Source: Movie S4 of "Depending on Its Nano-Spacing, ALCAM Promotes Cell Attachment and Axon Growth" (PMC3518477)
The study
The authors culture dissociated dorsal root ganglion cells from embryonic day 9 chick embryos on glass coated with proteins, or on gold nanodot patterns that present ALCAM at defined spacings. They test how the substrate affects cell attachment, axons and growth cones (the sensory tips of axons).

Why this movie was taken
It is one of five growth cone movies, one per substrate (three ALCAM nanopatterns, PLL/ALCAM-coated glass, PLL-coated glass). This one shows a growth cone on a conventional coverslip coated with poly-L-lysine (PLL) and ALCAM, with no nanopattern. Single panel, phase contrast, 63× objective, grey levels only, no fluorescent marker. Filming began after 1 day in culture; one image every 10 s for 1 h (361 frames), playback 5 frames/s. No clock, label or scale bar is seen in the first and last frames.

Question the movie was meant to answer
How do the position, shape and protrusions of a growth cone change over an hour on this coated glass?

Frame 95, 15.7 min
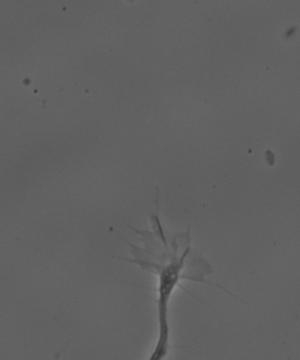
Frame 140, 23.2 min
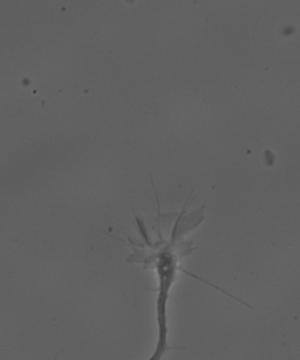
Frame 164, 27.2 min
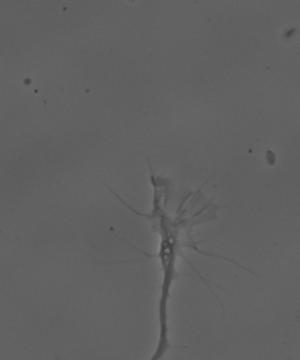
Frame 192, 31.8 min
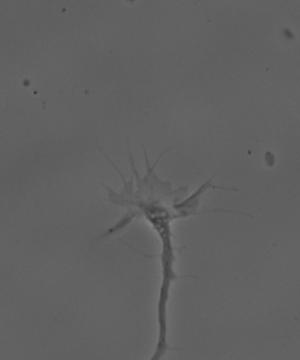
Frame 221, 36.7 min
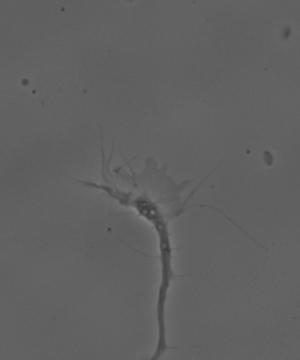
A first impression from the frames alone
A failed side branch may leave a permanent mark (kink plus fine process) on the axon. Seen: the core paused at about 16-23 min and sent a stout side process from this flank at about 19 min, which thinned to a thread and was not stabilized. By 29 min the shaft has a small spur with a fine process at almost the same distance along the axon and on the same flank. The kink stays there to 60 min, while its fine process fades at times. The earlier notes treated the abandoned branch and the stationary kink as unrelated. Inference: leftover adhesion, actin or a few microtubules at the failed branch base may fix a shaft feature. Known from other neurons: pause sites can later give rise to interstitial branches. The base position must be tracked frame by frame, because the neck narrowed in between.

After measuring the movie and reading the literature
Old growth cone thread becomes an axon spur
In one filmed nerve fibre, a thin feeler on the side of the growing tip, briefly thickened by what looks like a folding sheet of membrane, stayed in place as the tip moved on and ended as a small fixed spur at a bend.

What was not tested comes first. Phase contrast shows no adhesions, actin or microtubules, and one hour is too short to see a branch regrow. I made no blind count of spurs against former side processes. So the cause of the spur is open; what can be judged is its lineage, in one event in one axon.

The first reader proposed that a side branch abandoned at about 19 min left the later spur and kink. I registered the movie to two fixed particle regions, which agree to about 0.1 px. Just outside the shaft, the thread that remains after the stout process stays near y=274 and is detected in 126 of 136 frames from 115 to 250, with no gap above two frames. Nearer the shaft its base slides about 5 px back between frames 140 and 155, as the neck narrows, then sits still as the spur. Other filopodia cross it, so some frames rest on the eye. The long process fades at about 41 min, leaving a stub; the kink lasts to the end.

"Branch" fits less well. A filopodium already ran on that flank before the stout phase, although crossings at frames 104-112 leave its identity unproved. A broad veil then folds down along filopodia there, and a broad flap lies on the same thread at 134-138. I read the stout process as a veil on a filopodium for a minute or two (inference).

Does the stout phase matter? The counts are small and mixed. By eye, four stout right-flank processes appear in this movie: one left the prominent spur, two left finer shaft processes, and one, at frames 52-58, left a thread that was swept away with no lasting spur. In S1 one stout process left a lasting shaft process. In S5 one lasting kink formed at a thread with no obvious stout phase. Thus a role for the stout phase is not excluded, but it is neither sufficient nor clearly needed.

The kink may have its own cause. The lower shaft was already tilted about 9 degrees, and the bend grew from 6 to about 15 degrees as the upper shaft swung left. The growth cone's path alone might explain it.

Similar events occur in 2 of 4 other movies. The paper passages and Figs 4-7 and S3 do not follow processes into the shaft. Related abstracts were not opened, so novelty is a cautious guess.

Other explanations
1. The stout phase (failed branch) leaves a special mark. For: of 4 stout right-flank processes noticed by eye in S4 (not an exhaustive or blind list), 1 left the prominent spur (112-119), 2 left finer shaft processes (about 153-157, fading by about 265; about 200-210, still present at 361). S1: 1 stout process (frames 90-112) left a shaft process to 361. Against: 1 of 4 (frames 52-58) left a thread swept up at 107-112 with no lasting spur; the S5 kink had no obvious stout phase. The other S4 shaft processes are weak controls: the left one (y about 256) had a thick base at 144-160, and the right one (y about 345) was there at frame 1, so its origin is unseen. Microtubules unseen. 0.25.
2. The spur arises from another filopodium or de novo. Against: near-continuous line, longest gap 2 frames; but crossings exist. 0.1.
3. The kink only records the path of the growth cone. For: lower tilt is already about 9 degrees in frames 136-150 and the bend grows as the upper shaft swings left. It also outlasts the long process in S4, so pull through that process is not needed to hold it later. Against: in S5 the kink is at a thread base; in S3 the shaft is straighter once fewer processes remain. 0.4 that path alone suffices; compatible with the main reading of the spur.
4. Drift, focus or halo artefact: excluded as main cause by registration and persistence. 0.02.

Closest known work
No paper other than the source was opened, so novelty is judged from titles and abstract openings only.
PMC8714070 (not opened): in mouse hippocampal neurons, branches from lamellipodia or growth cone splitting collapse soon, while those from filopodia persist. Same: broad side process short-lived, filopodial one lasts. Differs: branch stability, not shaft spurs.
PMC4167701 (not opened): in fibroblasts, filopodial adhesions mature only with lamellipodial activity beside them. Same: veil cycles around a filopodium. Differs: cell type; adhesions imaged.
PMC8899016 (not opened): sensory axon collateral branches develop from axonal filopodia. Same: cell class and structure. Differs: origin from the growth cone not stated in the part seen.
From memory, untested: reports that growth cone pause sites later give interstitial branches.
Left as possibly new: only the frame-by-frame lineage of one veil-thickened thread into one spur.

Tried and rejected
Kymograph at x=176 is inside the neck and halo before about frame 155. Ridge picking before frame 115 hits in every frame because neighbours fill the window, so it was not used as evidence. Shaft segmentation fails in the growth cone before about frame 136, including the first row of the angle table. A third particle for drift was unreliable and dropped. My first draft used the left (y 256) and right (y 345) shaft processes as proof that no stout phase is needed; their histories do not allow that and the claim was narrowed. Not done: blind spur count, kink measurement in S1-S3 and S5. Literature: 6 searches, none opened; call budget used up.

